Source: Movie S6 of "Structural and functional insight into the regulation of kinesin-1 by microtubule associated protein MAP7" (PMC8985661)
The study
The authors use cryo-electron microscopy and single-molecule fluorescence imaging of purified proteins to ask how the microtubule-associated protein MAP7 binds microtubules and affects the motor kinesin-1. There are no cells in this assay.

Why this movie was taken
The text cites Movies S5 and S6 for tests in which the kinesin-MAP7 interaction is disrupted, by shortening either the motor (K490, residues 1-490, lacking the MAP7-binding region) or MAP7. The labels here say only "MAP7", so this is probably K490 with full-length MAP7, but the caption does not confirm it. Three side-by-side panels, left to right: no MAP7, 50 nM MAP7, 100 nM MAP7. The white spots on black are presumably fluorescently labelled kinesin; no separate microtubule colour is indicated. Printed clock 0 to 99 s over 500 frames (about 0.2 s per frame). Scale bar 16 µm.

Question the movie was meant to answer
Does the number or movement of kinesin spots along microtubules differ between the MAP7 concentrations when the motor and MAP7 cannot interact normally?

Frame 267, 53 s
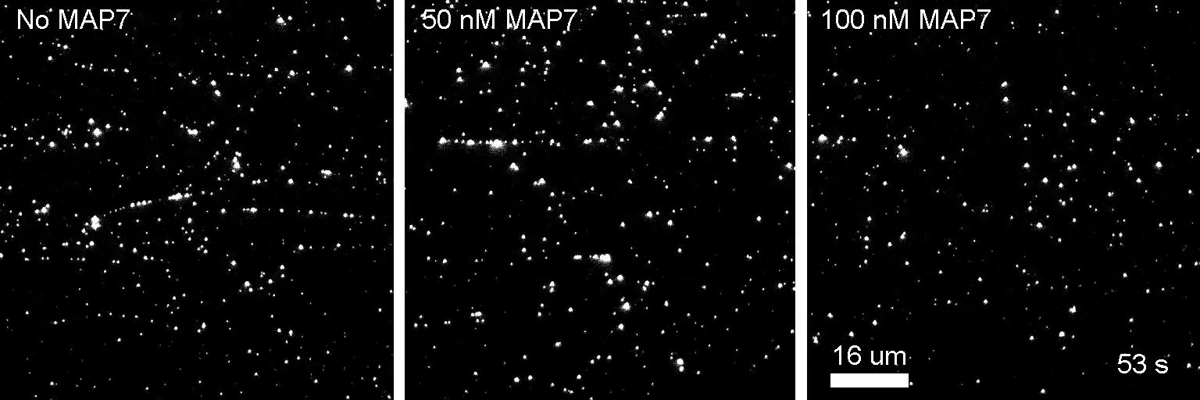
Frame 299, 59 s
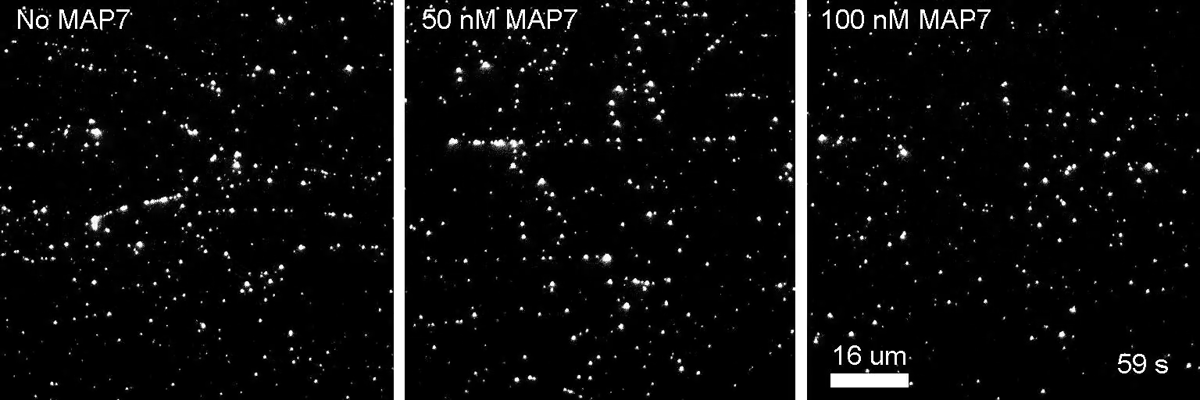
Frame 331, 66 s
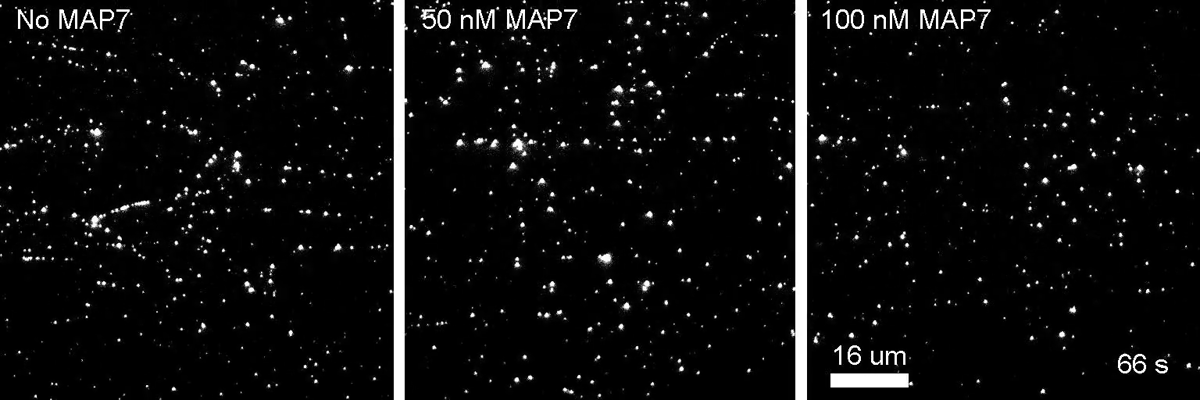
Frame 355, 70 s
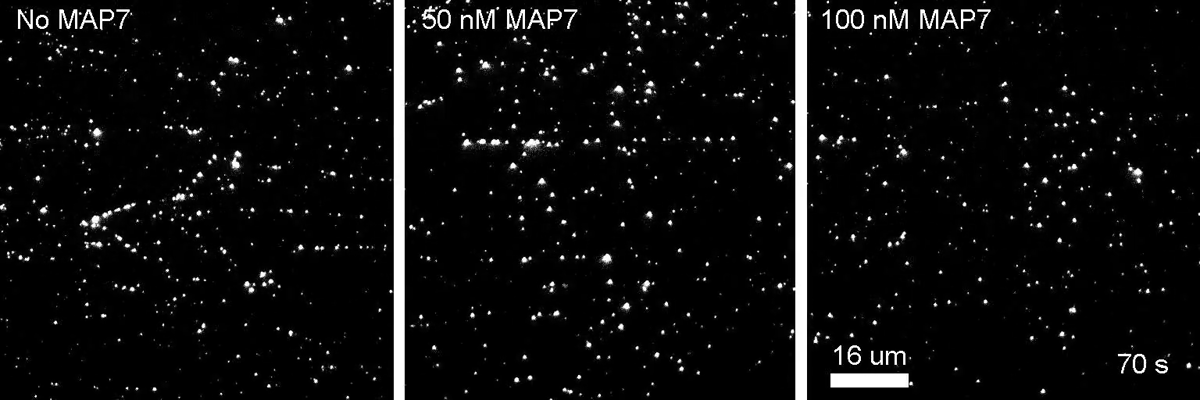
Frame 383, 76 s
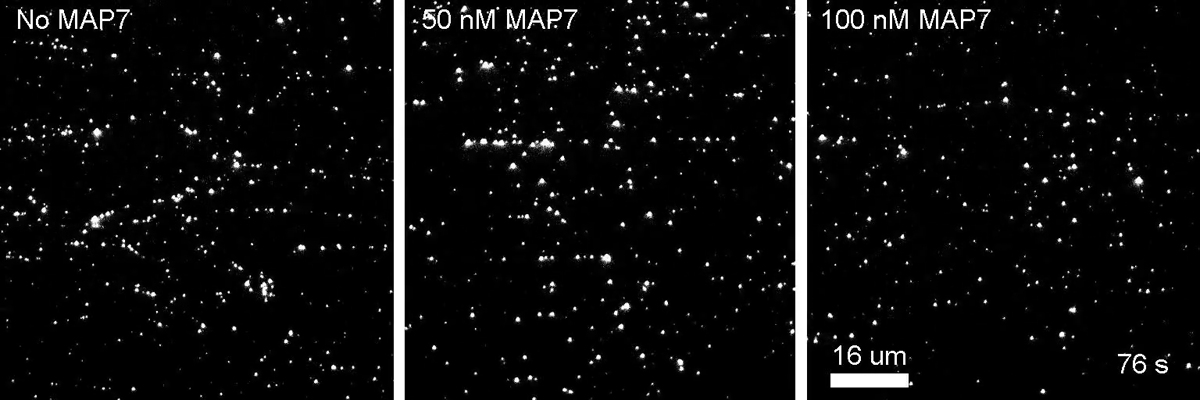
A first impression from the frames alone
Formerly fixed end spots start moving as the cluster arrives, leaving a dark stretch: possible antiparallel microtubule sliding. Seen: the outermost bright spot holds still for about 50 s. It then moves back along the row, roughly 10 µm by about 88 s (near 0.3 µm/s). A second fixed spot a few µm inward starts moving the same way within a few seconds. Both onsets follow the arrival and stall of the composite cluster, which then reverses. Almost no spots reappear on the vacated stretch behind the outer spot. Motors between it and the cluster bunch toward it. Inference: the outer spot may mark the plus end of one microtubule that is dragged along an antiparallel partner by multi-head kinesin aggregates engaging both. Motors walking toward that end on a filament dragged the other way would look slow or stationary. The notes favour motor transfer, but the near-simultaneous onset of two static spots and the dark wake fit a moving filament end at least as well. The unequal speeds of the spots and cluster mean a purely rigid shift is not enough. K490 has no known second microtubule-binding site, so sliding would need aggregates.

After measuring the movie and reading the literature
A kinesin-coated microtubule end seems to be dragged
In one event in a test-tube motor assay, a bright microtubule end that had been still for 50 seconds moved back about 10 micrometres along a row carrying oppositely directed motors, starting just as a large clump of motors stalled nearby, and no motor was seen again on the stretch it left.

Three tests would settle this and cannot be run: a labelled microtubule, its polarity, and clump-free motor. What follows is one event, with no axial repeat in three other movies.

In the 50 nM MAP7 panel a bright spot at the left end of a long row is still for 50 s and then retreats 9.8 µm at about 0.26 µm/s. A second still spot 6-7 µm inward starts within 0.4 s and moves more slowly. Of 100 bright static spots in the panel, only these two translate; five others simply vanish. The first reader's observation is right.

Single motors had walked left onto the outer spot and stopped, so it marks a plus end, while others left x~470 rightward along the same row: the tracks there are antiparallel. After the retreat no motor used the vacated stretch, busy in 63% of earlier frames. With equal exposure, 1 of 20 equally busy control stretches also fell silent, so this supports a withdrawn filament end but does not prove it. Late in the movie the tip and its trailing spots bend off the line. Together these make a moving filament end likely, about 80%.

The cause is inferred. A large clump stalls at x~487 at about the onset, then reverses. A clump gripping both microtubules would do this and drag the free one away from its own plus end, the direction seen. Several measurements do not help or count against it. Leftward motors further right are not slowed, so the long track does not slide. Tip and inner spots show no correlated speed changes, and their speed ratio varies from 0.14 to 0.91. A small off-row hook would fit a folded end. I give sliding by clumps about 50% and a folded end about 25%.

Movie S5 without MAP7 shows a bright end swinging sideways, leaving its old stretch nearly empty, and loops shift in the no-MAP7 panel of S6. Filament ends can thus move without MAP7, but that is not evidence for axial sliding.

The paper uses the movie to show that MAP7 inhibits kinesin; Figs. 2-4 show no sliding. Fig. S8 and the captions could not be opened. The nearest paper opened shows sliding by tailless dynein and attributes kinesin-1 sliding to its tail. What remains new is a single suggestive event with a probably tailless kinesin-1, of a known kind, useful mainly as a caution when reading slow or reversing motors in overlaps.

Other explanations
1. Loosened end of an otherwise anchored microtubule folded or buckled back (about 25%; still a moving end). For: unslowed leftward motors at x=520-600; an oblique track ends near x~470; a small off-row hook at x~485-492, y~147-152 appears in the frames 330-410 maximum projection; late bending. Against: spots mostly stay on one line, frames 254-400. A loop out of the TIRF plane would be invisible.
2. Microtubules fixed; motor clumps change track and walk right (about 12%). For: non-rigid motion, no correlated speed changes, tracks do switch, and 1 of 20 busy control stretches also fell silent. Against: two spots static for 50 s start together; tip slower than row walkers (0.37-0.68 µm/s).
3. Shrinkage from the plus end carrying motors (about 4%). For: speed within the known range (established knowledge). Against: taxol present, and the inner spot moves before the end reaches it.
4. Free microtubule end moved by flow or diffusion, other (about 9%, the remaining share with drift). Against: other spots still, sustained one-way motion. Drift, duplicate frames: excluded.

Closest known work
Nearest opened: PMC3762337 (by keyword). Tailless two-headed dynein crosslinks and slides antiparallel microtubules; motors pause and reverse at overlaps; aggregates excluded. Same: reversal at an antiparallel overlap and axial motion with a truncated motor. Differs: dynein, labelled filaments, many events. Its Fig. 6 legend says kinesin-1 slides microtubules through a second, non-motor site in its tail, which K490 would lack. What is left as new: one suggestive event with (probably) tailless kinesin-1 and visible clumps.
PMC4736040 (by keyword): cites kinesin-1 heavy chain driven sliding in cells; full-length motor.
PMC6446838 (by keyword): only hit is that fly ensconsin is needed for kinesin-1 microtubule sliding.
Title/abstract only: PMC11268426 (depletion attraction with kinesin-14 bundles), PMC6200392 (PRC1/Kif4A end-tags and sliding).
Established knowledge, not retrieved: artificially clustered truncated kinesin-1 slides microtubules in active gels, so sliding by motor clumps is a known kind.

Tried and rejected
Rigid whole-row shift: rejected. Co-fluctuation of tip and inner spots: no correlation; no positive control was run, and the window mixes spots moving both ways. First dark-wake count overstated the evidence; replaced by an equal-exposure test with control windows. A first control with overlapping windows (0 of 211 silent at 60% or more, longer exposure) was dropped because the windows are not independent. Tracks at x=586 and of released spot 2 were hijacked by neighbours. Minus end of the moving filament: not found. Static-spot survey was done only for the 50 nM panel; the other movies were screened by eye. Page view of fig. S8 failed. Not possible here: labelled microtubules, polarity marks, gel-filtered motor.

